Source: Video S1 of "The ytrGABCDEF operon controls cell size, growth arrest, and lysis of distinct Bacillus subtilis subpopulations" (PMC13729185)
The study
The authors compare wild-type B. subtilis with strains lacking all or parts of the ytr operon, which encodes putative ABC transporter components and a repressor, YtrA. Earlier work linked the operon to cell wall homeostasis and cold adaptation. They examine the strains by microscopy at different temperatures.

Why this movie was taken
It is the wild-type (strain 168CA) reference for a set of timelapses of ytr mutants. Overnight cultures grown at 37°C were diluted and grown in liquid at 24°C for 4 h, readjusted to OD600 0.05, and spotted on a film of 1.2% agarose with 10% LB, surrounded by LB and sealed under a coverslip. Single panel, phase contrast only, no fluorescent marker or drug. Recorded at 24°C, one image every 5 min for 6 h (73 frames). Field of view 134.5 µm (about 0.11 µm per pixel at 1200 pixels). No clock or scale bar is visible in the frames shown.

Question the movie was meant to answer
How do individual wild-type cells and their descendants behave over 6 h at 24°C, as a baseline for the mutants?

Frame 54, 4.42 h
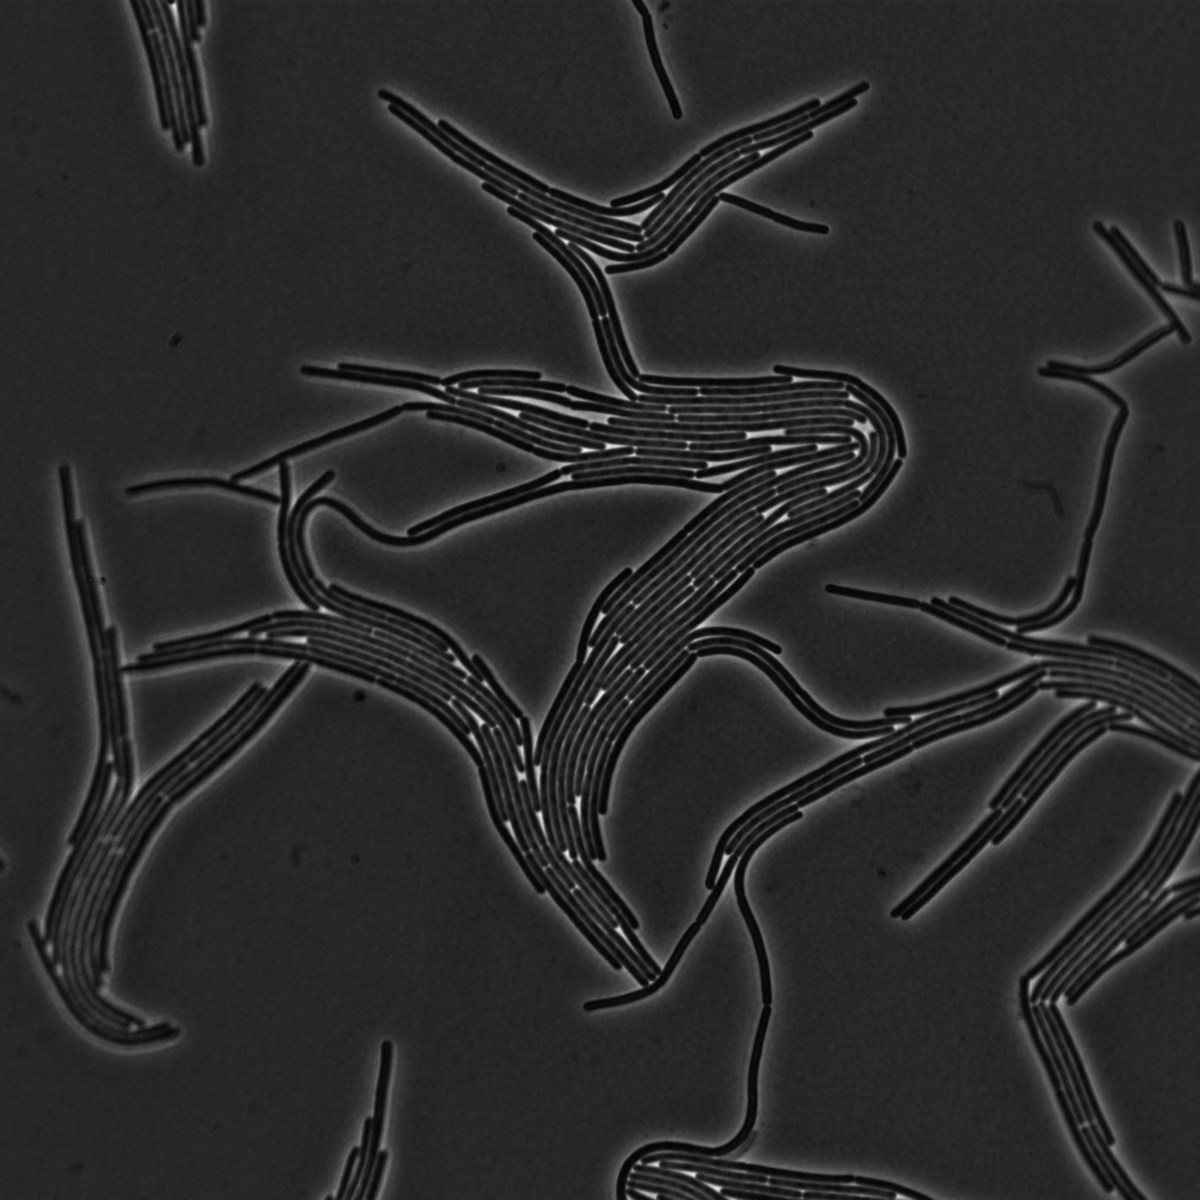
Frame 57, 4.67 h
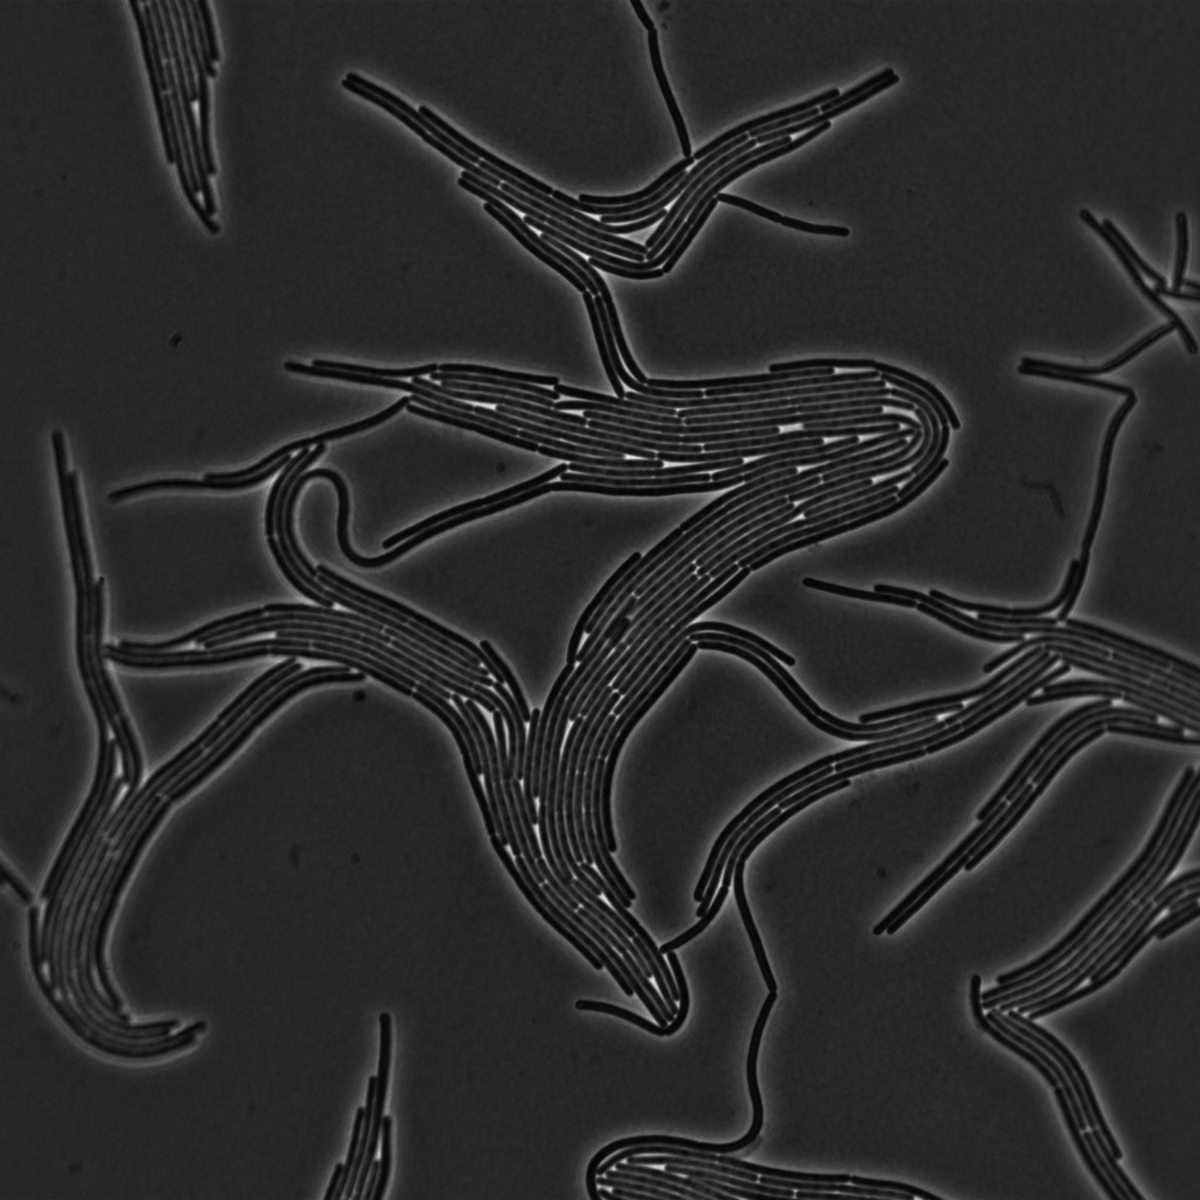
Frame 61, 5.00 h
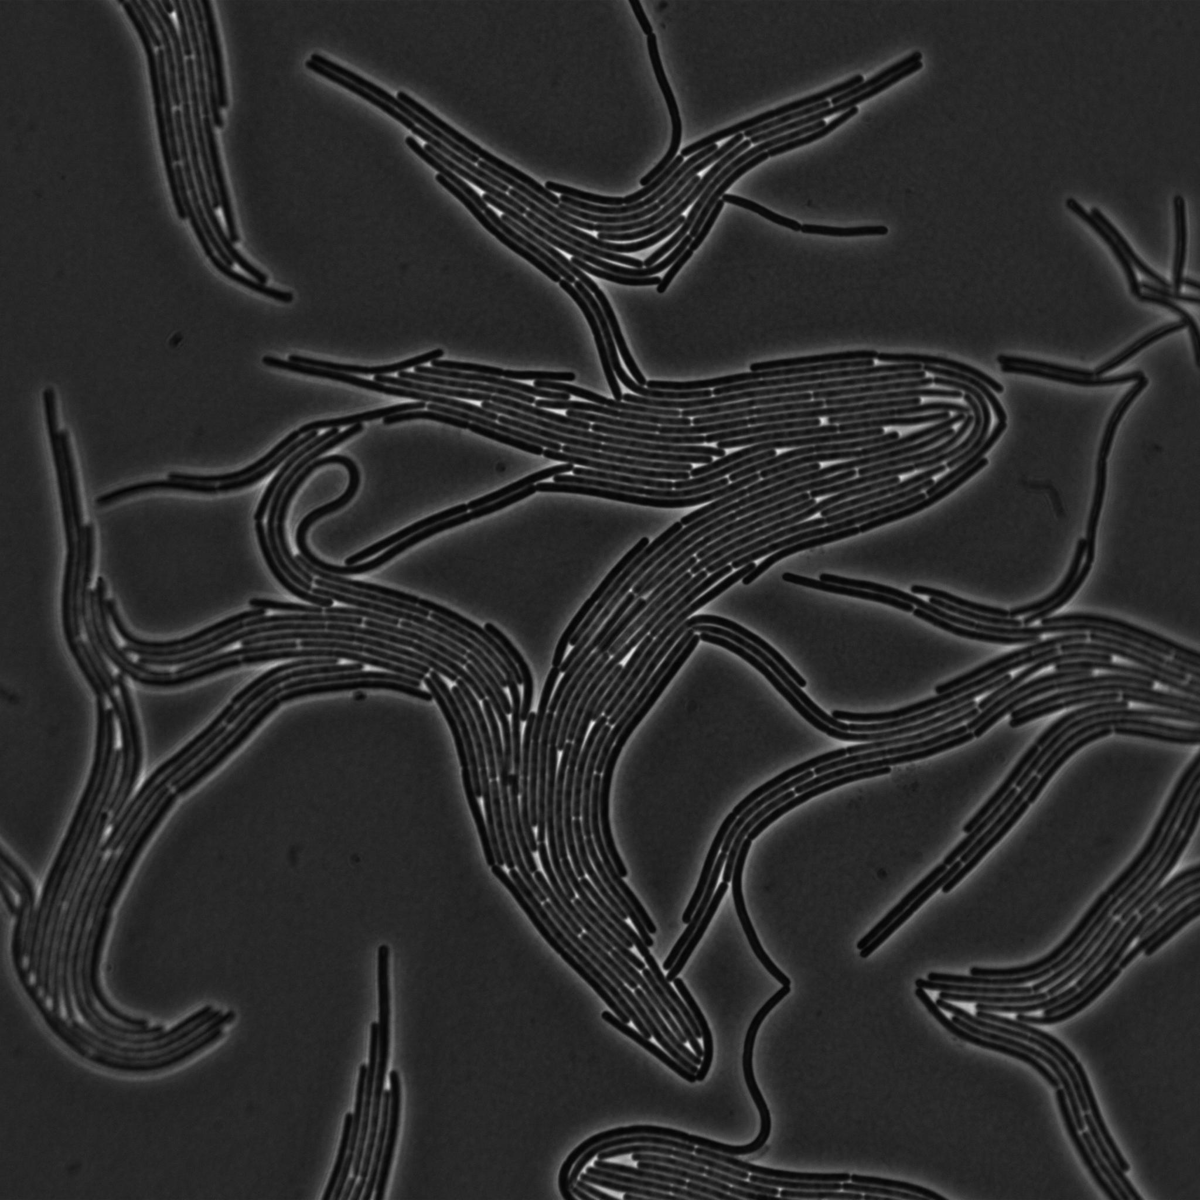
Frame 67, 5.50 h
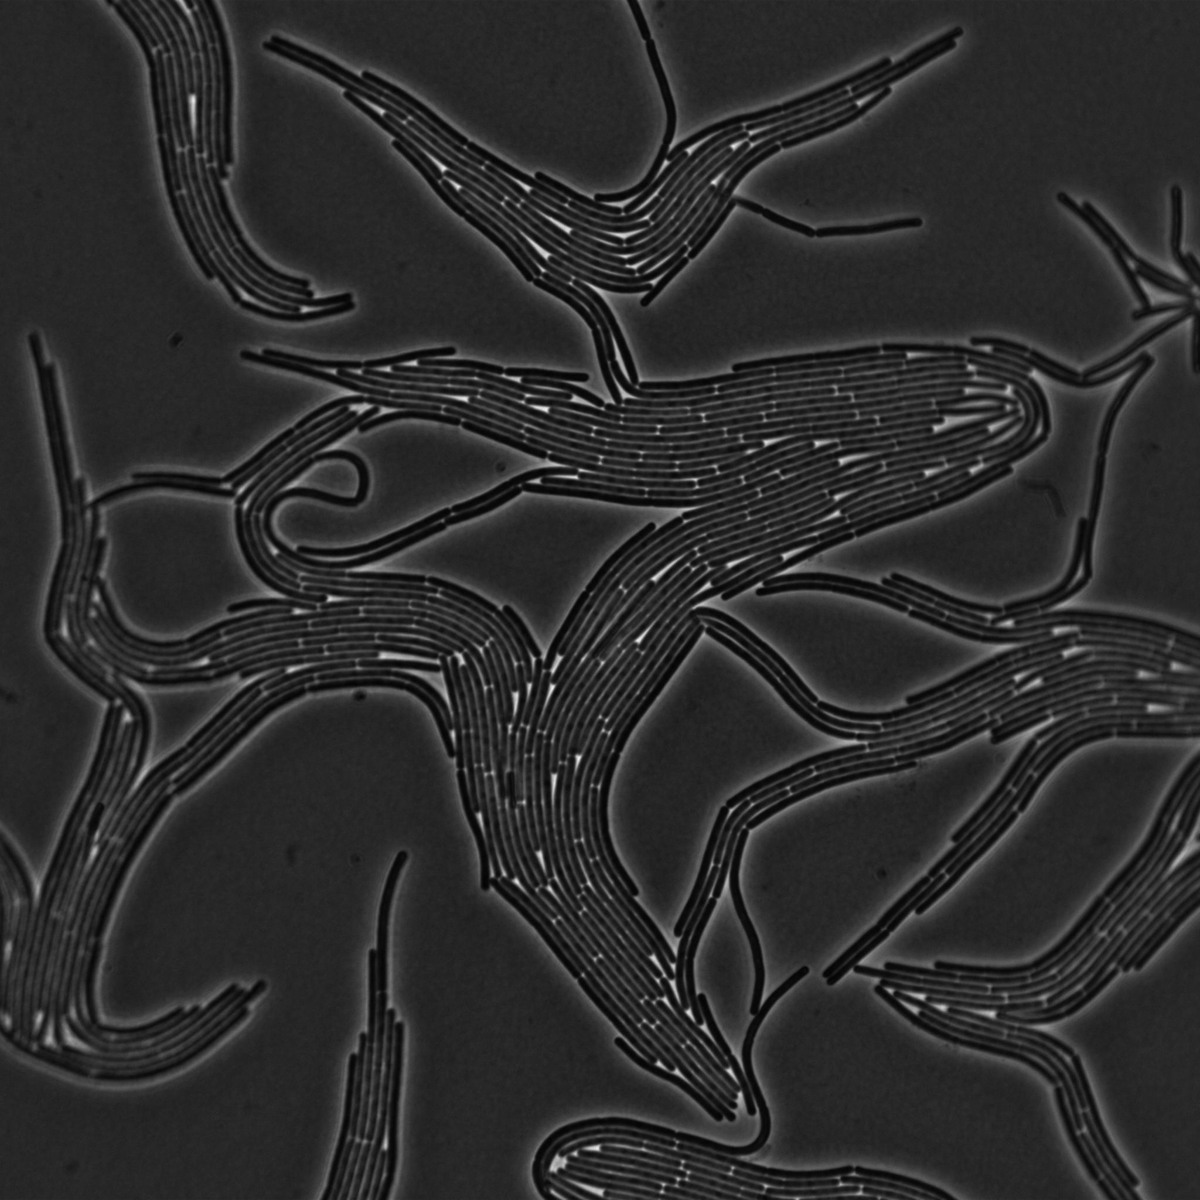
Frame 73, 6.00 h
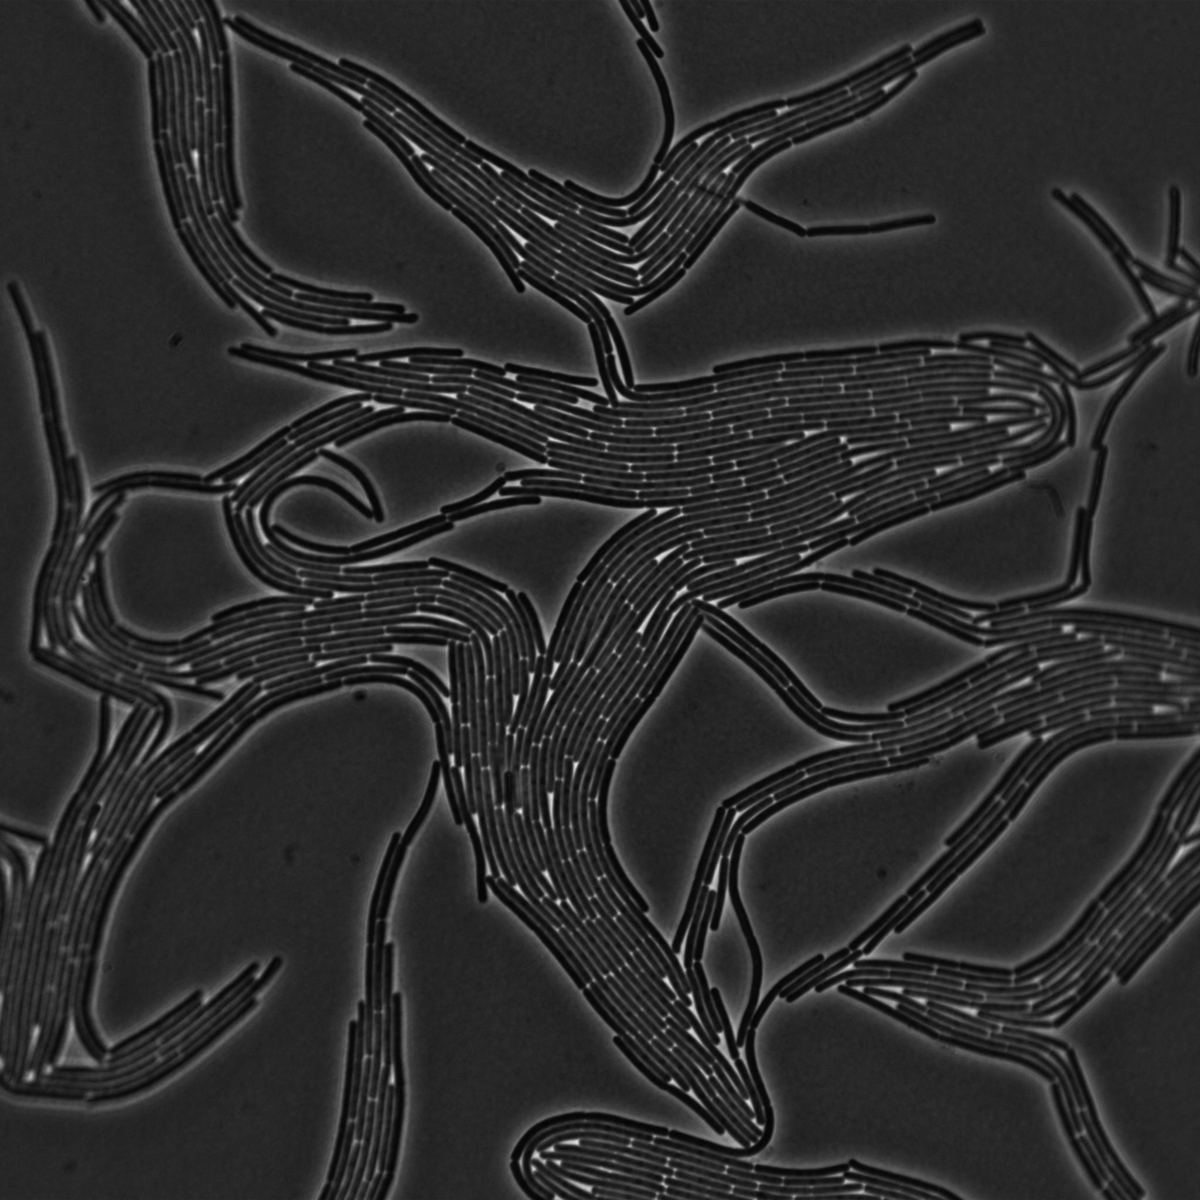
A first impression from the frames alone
Junctions become denser as elongation slows, suggesting that division outlasts growth. Seen: at 4.67 h many cells in the central bundle appear as long uninterrupted lines, whereas from 5.25 to 6.00 h short bright breaks punctuate most rows and visible segments look shorter. Established: B. subtilis divides at smaller sizes when nutrients are poor. Inference: septation committed before the slowdown continues while elongation falls, giving reductive division. Alternatively, old hidden septa are only now being split, because autolysin cleavage catches up when growth slows. These two explanations concern different cell wall machinery and could give different baselines for cell length.

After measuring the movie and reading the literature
Cells keep splitting after colony growth slows
In the last hour or so of one movie of normal soil bacteria, cells lengthen ever more slowly while visible breaks between them keep appearing, so the visible rods get shorter in most but not all parts of the colony; the images cannot show whether new dividing walls are forming or old ones are only now coming apart.

The test that would name the cause, a membrane or FtsZ marker on the same pad, cannot be run here, and there is only one wild-type movie. What follows is therefore an observation with an untested mechanism.

The first reader saw correctly. The colony lengthens at about 0.6-0.7 per hour until about 4.9 h, then slows to 0.18 per hour. Visible breaks do not slow with it: they rise from 276 to 632 between 4.67 and 6.00 h, and row length per break falls from 20.4 to 13.7 µm, below every earlier sampled value. In the central bundle row length grows 12% while breaks double. Of 58 bright breaks tracked back from the last frame, 53 arose within the preceding 80 minutes, and they can be seen forming within unbroken rows. Background signal is flat, sharpness falls slightly and four thresholds agree, so this is not an imaging effect.

Several results narrow it. Spacing fell in 4 of 5 patches and 4 of 5 boxes, not in the upper colony, which stayed at 16 µm even as it slowed. The central box had been at 14.4 µm at frame 45, so frame 57 is near a peak. ΔytrA spacing fell from 25.9 to 20.2 µm with no slowing, and the full-operon deletion slowed partly without a clear drop. The tie to slowing is thus a coincidence in time within the wild-type bundles, not a shown cause.

Phase contrast shows daughters parting, not walls being built. In the autolysin-deficient strain, chains run as unbroken lines, so unsplit walls can be invisible. Traced rods of 9-14 µm exceed the authors' hand-separated wild-type lengths of mostly 2.5-6 µm (Fig. S14), so they are probably short chains and some late breaks are probably overdue splitting. A delay between growth and breaking fits better than none, but anything from 0.5 to 2.5 h will do, and late septation gives the same curve. One Nile red image of a long wild-type rod shows no clear walls, and breaks do not brighten faster late than early. I put late splitting of older septa at about 55% and reductive division at about 35%; both may contribute.

The paper shows only the end states: long in log phase, short at OD 2. Nutrient-dependent size in B. subtilis is reviewed in PMC8270655. My limited searches found no pad time course of this transition. The finding is an ordinary kind of change; its practical point is that mutant lengths should be compared at matched growth rate.

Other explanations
(1) Reductive division: new or committed septa completing as elongation falls, about 35%. For: size reduction in poor growth is established; Fig. S9 shows wild type long at OD 0.4 and short at OD 2; no clear septa in the long Nile red rod. Against: segments before the slowdown look too long to be single cells by Fig. S14. Both may act together. (2) Change with colony age, packing or position rather than slowing itself, about 7%: ΔytrA spacing declined without slowing, the upper colony slowed without a decline, and the central box was at a low value at frame 45. Against: whole-field spacing falls below every earlier value only during the slowdown. (3) Optical artefact, about 3%. Against: stable background, slightly falling sharpness, four thresholds, breaks followed frame by frame.

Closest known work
Nearest opened: PMC13729185 (source, opened): same strain and temperature, log-phase rods long and stationary cells short in Fig. S9 and S10; no time course. PMC8270655 (opened, keyword passages): review of nutrient control of B. subtilis elongation and division, size tracking nutrients; the passages returned do not measure breaks through a slowdown on a pad. What is left as new is only the time course in one wild-type movie: breaks continuing while elongation falls. Not opened, abstract openings only: PMC13018629 (E. coli and Salmonella volume through the growth curve), PMC10163005 (theory of growth and division decoupling), PMC6813450 (B. subtilis cell cycle with a division marker), PMC13599486 (B. subtilis membrane reporter; completion of division hard to determine), PMC13277317 (chained versus separated state).

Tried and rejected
Skeleton segmentation bridged rows through junctions; replaced by an oriented ridge and junction detector checked by overlay. Threshold 6 picked up cytoplasmic mottling (249 then 225 points, no rise) and was dropped for 10 or more. The packed-region measure covered too little area. Optical flow before frame 60 is only supporting. Back-tracking lost 9 of 67, 13 of 35 and 5 of 16 junctions. The delay model could not separate late septation from late splitting. Membrane staining and a second wild-type movie are unavailable.

